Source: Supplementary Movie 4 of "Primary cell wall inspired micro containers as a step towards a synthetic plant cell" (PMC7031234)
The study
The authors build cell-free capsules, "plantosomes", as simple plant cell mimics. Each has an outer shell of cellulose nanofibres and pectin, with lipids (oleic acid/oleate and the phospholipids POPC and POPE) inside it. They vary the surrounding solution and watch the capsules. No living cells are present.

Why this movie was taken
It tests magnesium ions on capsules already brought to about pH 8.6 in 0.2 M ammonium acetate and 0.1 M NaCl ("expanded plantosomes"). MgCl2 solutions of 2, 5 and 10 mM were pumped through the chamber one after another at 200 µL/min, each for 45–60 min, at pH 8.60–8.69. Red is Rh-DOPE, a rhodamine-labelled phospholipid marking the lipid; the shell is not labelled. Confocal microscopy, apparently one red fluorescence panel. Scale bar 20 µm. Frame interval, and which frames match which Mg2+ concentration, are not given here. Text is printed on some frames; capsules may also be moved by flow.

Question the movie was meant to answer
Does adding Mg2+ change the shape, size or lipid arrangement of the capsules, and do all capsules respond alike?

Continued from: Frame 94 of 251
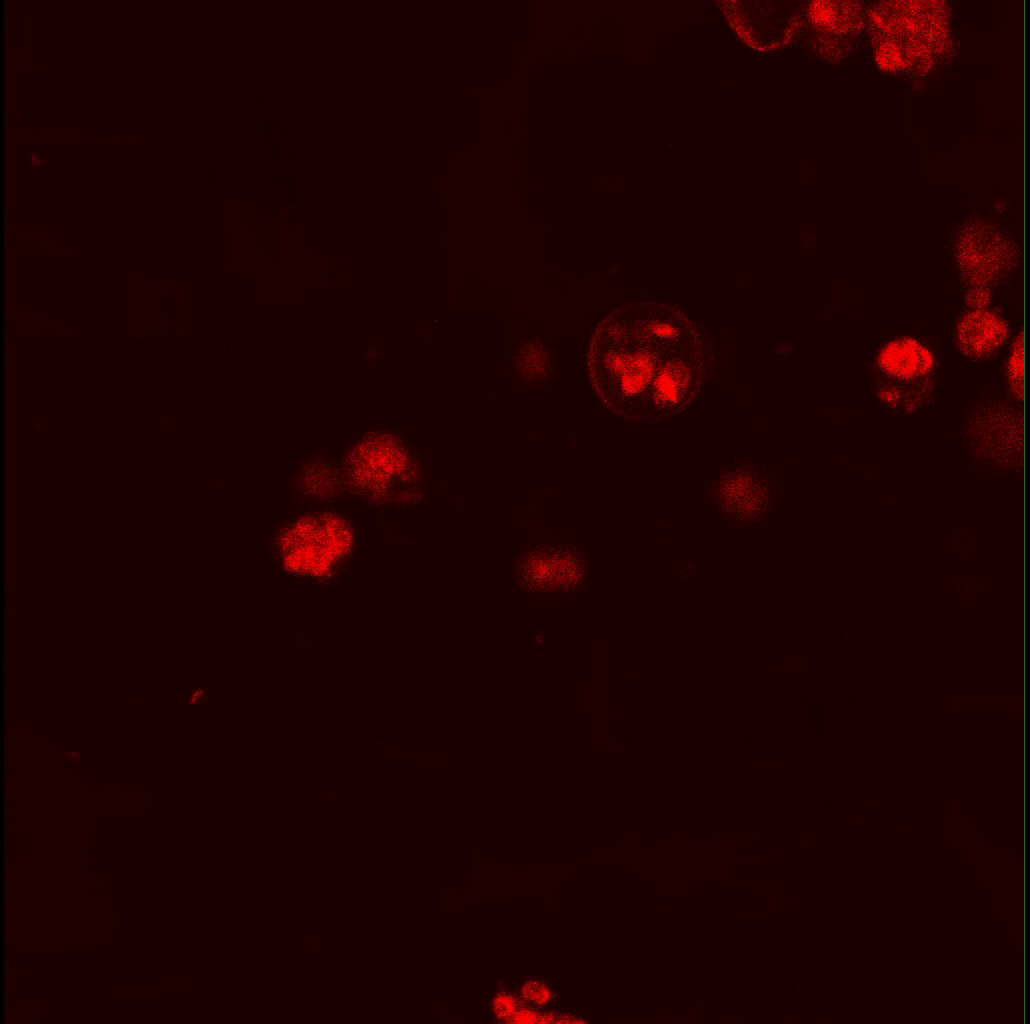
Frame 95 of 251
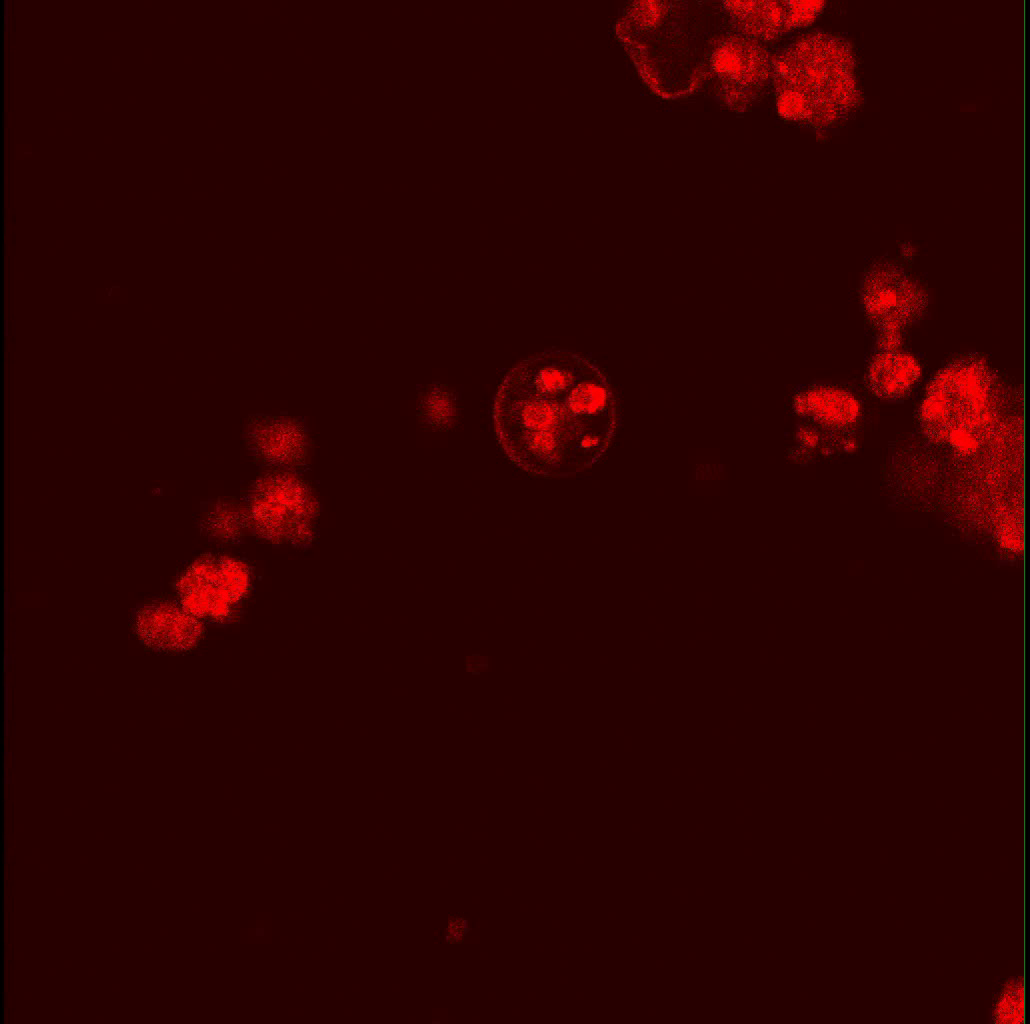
The attached plantosomes keep their form across what is probably a pause in recording. Nearly the whole population shifts together by about 11 µm, while two loose capsules vanish and two others appear against the granular pair in a single step. A new Mg2+ step could fall in this gap, but nothing identifies one. The background is also brighter, so stronger Rh-DOPE signal cannot be read as lipid gain.

The stable capsule stays round, but the faint side bulge that had stood about 1 µm beyond its ring is gone, and the ring is slightly larger, near 12.5 µm. The bulge may have rounded up into the capsule during the pause, although a focal plane nearer the capsule's middle could explain both changes. Its three clumps now resolve into about five separate lipid bodies. Those clumps were therefore probably loose groupings rather than fusion in progress, again arguing against irreversible Mg2+ bridging. The bright compact capsule's main lipid mass looks longer and lobed above distinct small bodies, through rolling or rearrangement.

The angular contour in the upper cluster looks more kinked, consistent with slack membrane, though focus may contribute. The newcomers beside the granular pair may be adhering or merely lodged there by flow.

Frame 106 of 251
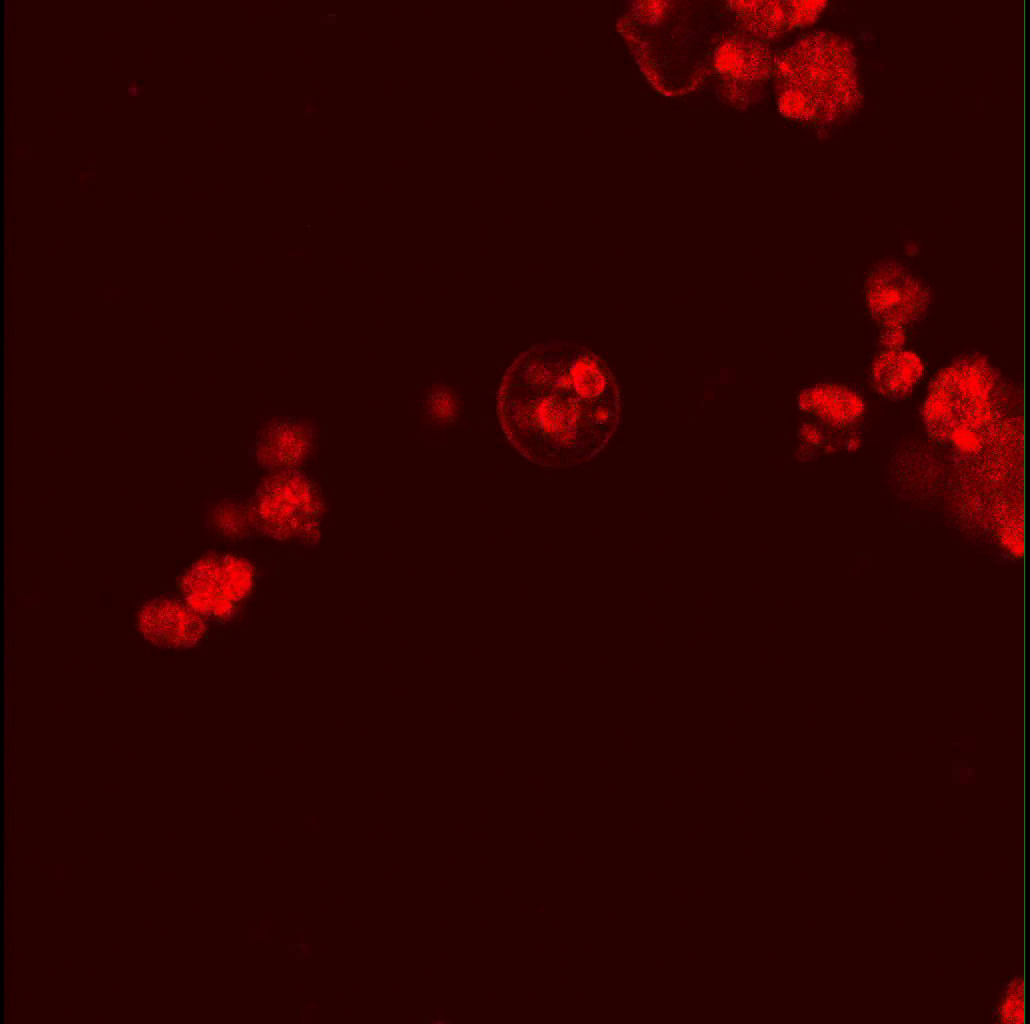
The attached plantosomes hold their form, with no swelling, collapse or release of lipid that would mark a Mg2+ response, and no new Mg2+ step can be identified.

The stable capsule keeps its round, 12 µm Rh-DOPE boundary while its lipid bodies crowd together, then separate into two larger rounded bodies and a few small ones. Several now have brighter rims than centres, so they are probably vesicles or layered membrane aggregates rather than uniform oil droplets, as would be expected for partly ionised oleate at this pH. The fall in the number of distinct bodies could mean fusion, but haze around the central one suggests some are out of focus, and earlier groupings came apart.

The two newcomers beside the granular pair stay put throughout, so they are held by adhesion or trapping rather than brushing past. This tempers my case against sticking between shells, though it does not implicate Mg2+. The angular contour now looks smoother, so the kink I noted was probably a flexible membrane fluctuating or moving through focus.

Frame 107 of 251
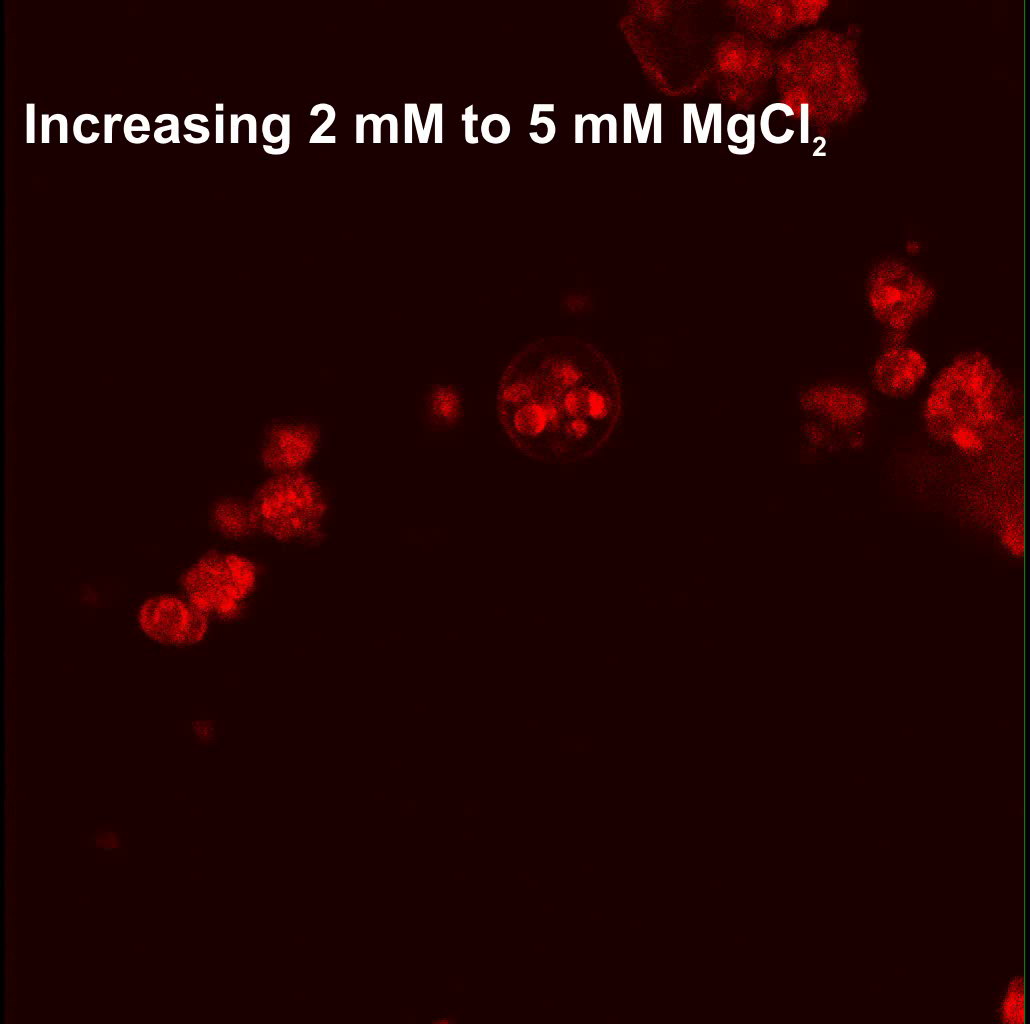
The chamber is now being switched from 2 to 5 mM MgCl₂, so this view is best read as the baseline for the new step; the local concentration may not have risen yet. The label implies that everything so far happened at 2 mM, so the step I suggested might fall in the recording gap at frame 95 did not occur there.

The stable plantosome remains round and about 12 µm across, and its lipid separates into about six bodies, several rounded. The two large bodies seen before were therefore probably overlapping or out-of-focus groups rather than fusion products, so at 2 mM the lipid bodies remained mobile and largely distinct.

The attached plantosomes keep their places, including the newcomers beside the granular pair. The newcomer at the end of that chain, about 7 by 5 µm, now shows a thin Rh-DOPE rim and an inner partition around dimmer spaces. It is therefore a second hollow capsule rather than one packed with lipid. Rh-DOPE is dimmer along the stable boundary and in the bright neighbour, but the background is darker too, so lipid loss cannot be inferred. A few faint small bodies appear nearby, probably carried in by flow.

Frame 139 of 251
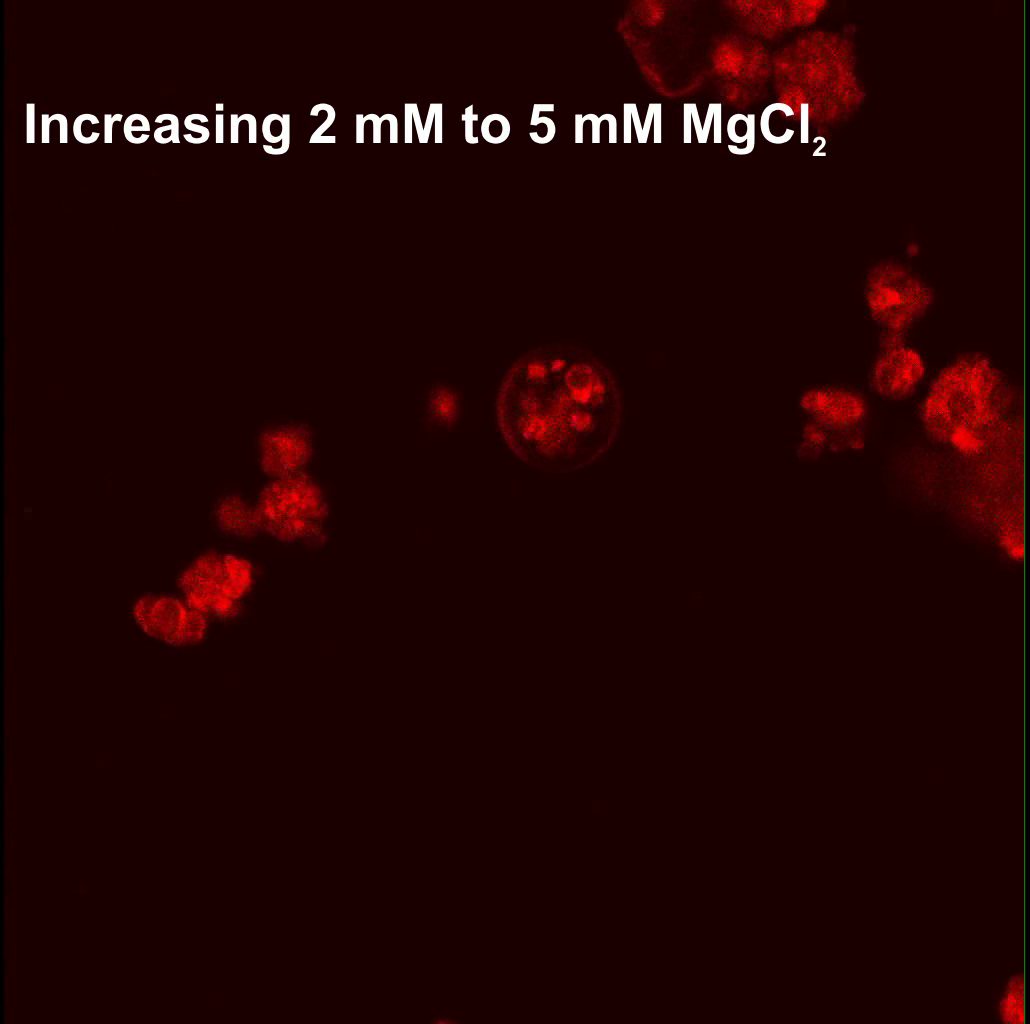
The attached plantosomes are tolerating the early 2-to-5 mM MgCl₂ switch, with no collapse, swelling or lipid release, although the Mg²⁺ concentration actually reached in the chamber is unknown. The stable capsule stays round and about 12 µm across. It shifts less than 1 µm relative to its neighbours, probably by slight rocking or flow.

Inside it, the lipid bodies crowd, blur and separate again repeatedly, ending as several distinct bodies around a hazy central group. The lumen therefore still seems fluid, and any extra Mg²⁺ has not locked the bodies together. One ends with a clear Rh-DOPE rim around a darker centre, strengthening the case that some are vesicles. The capsule's boundary is also easier to see on one side, so its earlier dimness was not lasting lipid loss.

The granular chain stays joined, including the newcomers, and its end capsule looks slightly more elongated, perhaps from a roll or focus change. The faint small bodies disappear, probably carried away by flow or out of focus.

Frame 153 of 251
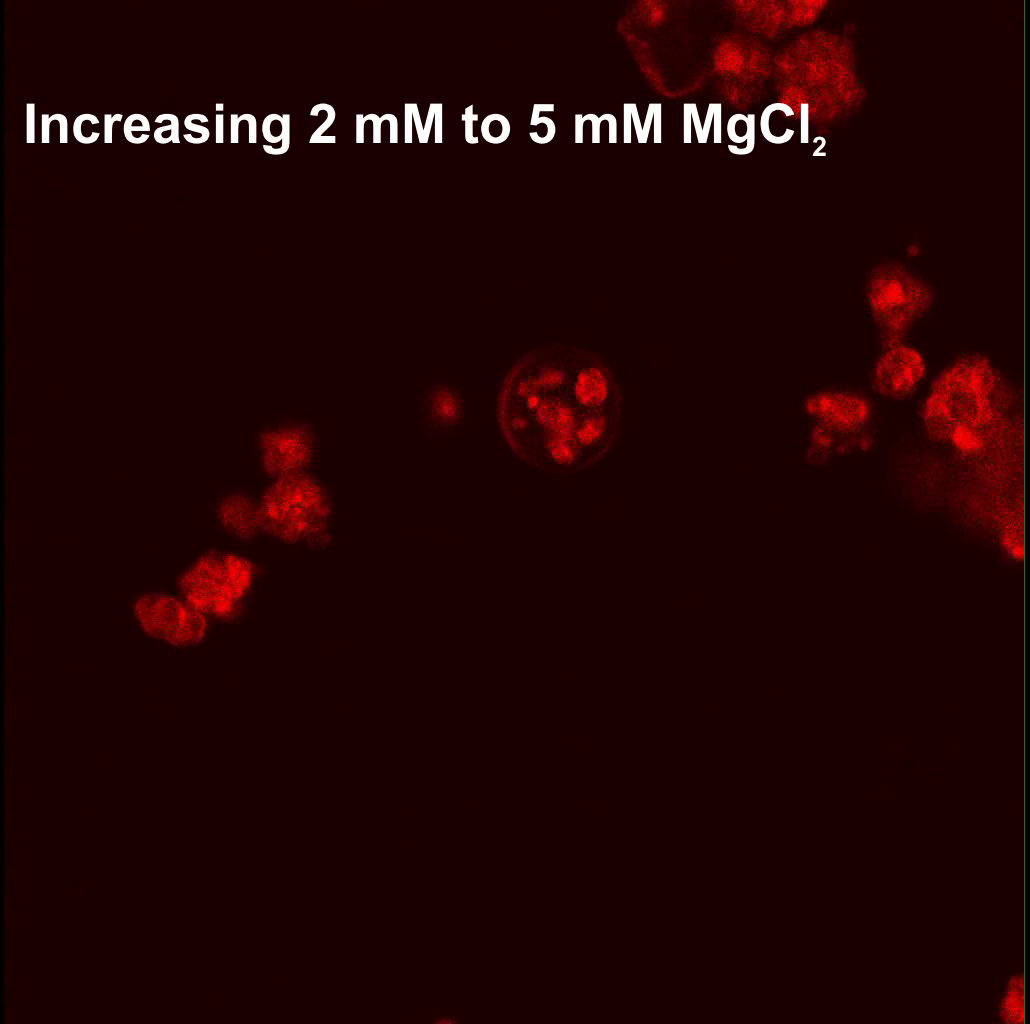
The attached plantosomes still tolerate the 2-to-5 mM MgCl₂ switch: none swells, collapses or visibly sheds lipid. The stable capsule stays round and about 12 µm across, so the lumen it encloses has not shrunk, while its lipid bodies keep exchanging places. Bodies gather near the top, spread, then crowd centrally, and the hazy central group sharpens into several distinct bodies. That haze was therefore probably lipid out of focus rather than a Mg²⁺-bonded aggregate.

The clearly rimmed body gives way to a fuller, granular one on the same side. It could have turned, left focus or touched another body, so neither vesicle filling nor fusion is established.

The bright compact capsule shifts just under 1 µm with its small lower bodies, which suggests they are attached and the whole unit rocks slightly. The granular chain and angular contour barely change, so any added Mg²⁺ has not visibly drawn the slack membrane in.

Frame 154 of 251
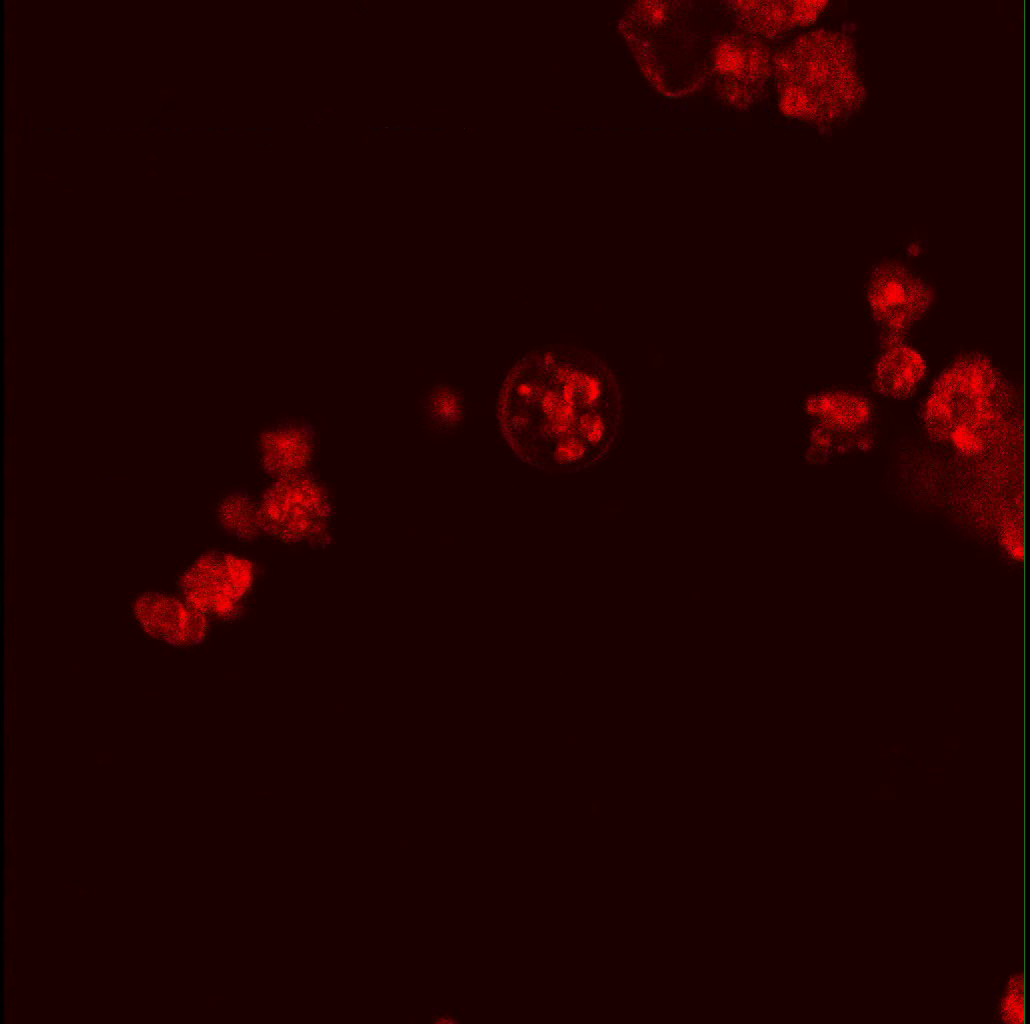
The attached plantosomes remain stable as the switch label disappears, with no swelling, collapse or visible lipid release. Capsule spacing is essentially unchanged and there is no field jump. The label's removal does not show that 5 mM Mg²⁺ has been reached inside the shells.

The stable capsule keeps its round Rh-DOPE boundary, about 12 µm across, while its contents shuffle by about 1 µm or less. A small bright body on one side moves up, another appears near the top, and the hazy lipid there is no longer distinct. The fuller granular body now looks like a curved band touching the central group. This could be contact, overlap in depth or the start of fusion, but similar groupings have come apart before, so Mg²⁺-driven merging is not established. The lower bodies remain separate. The lumen therefore still seems fluid, and the boundary shows no sign of being pulled inward by its contents.

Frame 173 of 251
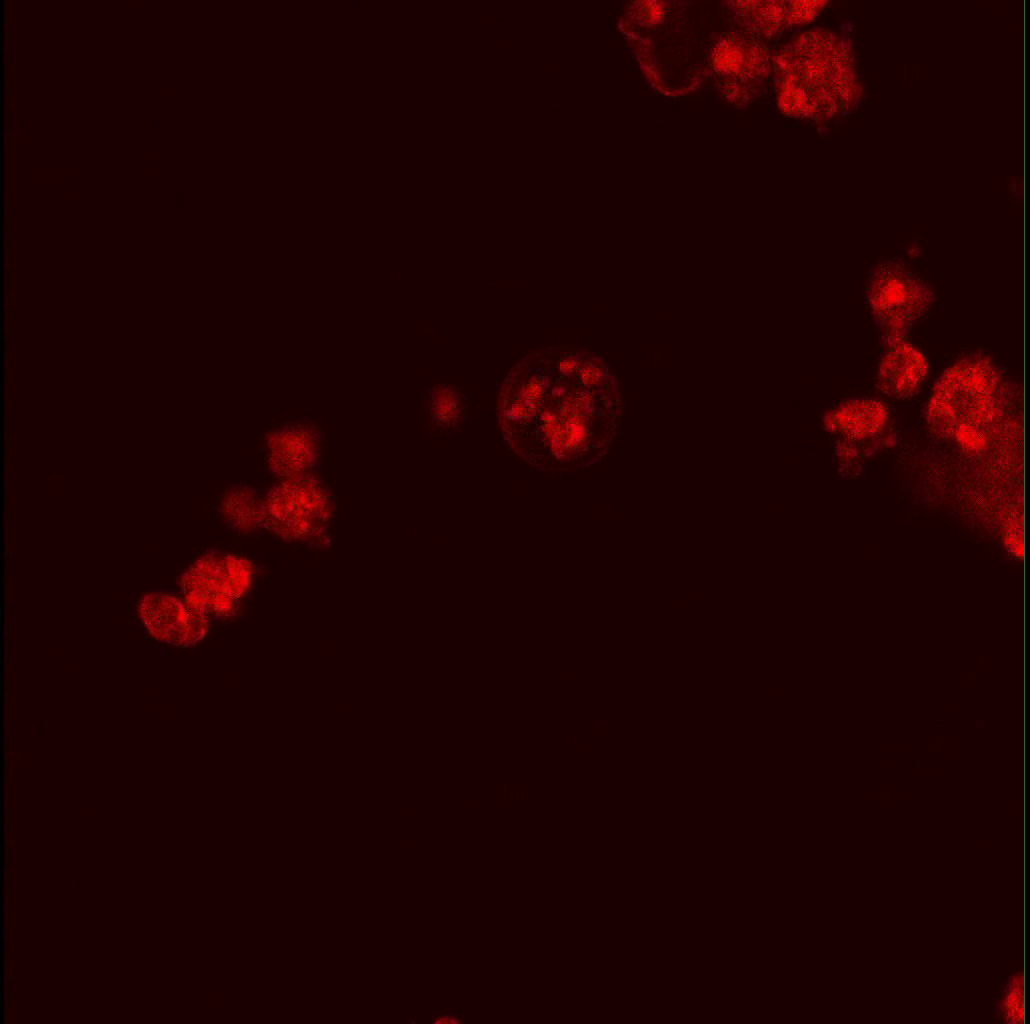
The expanded plantosomes still show no Mg²⁺-driven collapse, swelling or lipid release, although the concentration they experience remains unknown. The stable capsule keeps its round outline, about 12 µm across, while its lipid bodies spread toward the edge around a hazy centre, regroup, and end as several small bodies beside and above a larger lower mass. The curved band I flagged as possible fusion does not last, so it was more likely contact or overlap. A rimmed, dark-centred body appears and then goes from view, as a vesicle moving through focus would. Rh-DOPE along the boundary is now fainter, possibly through focus; continuous lipid lining cannot be confirmed.

The bright compact capsule moves about 2 µm toward the neighbouring granular group, mostly in one short step, carrying its small lower bodies with it. Flow releasing or rocking a loosely held capsule is likelier than Mg²⁺ attraction. The granular chain stays joined, and the angular contour remains slack.

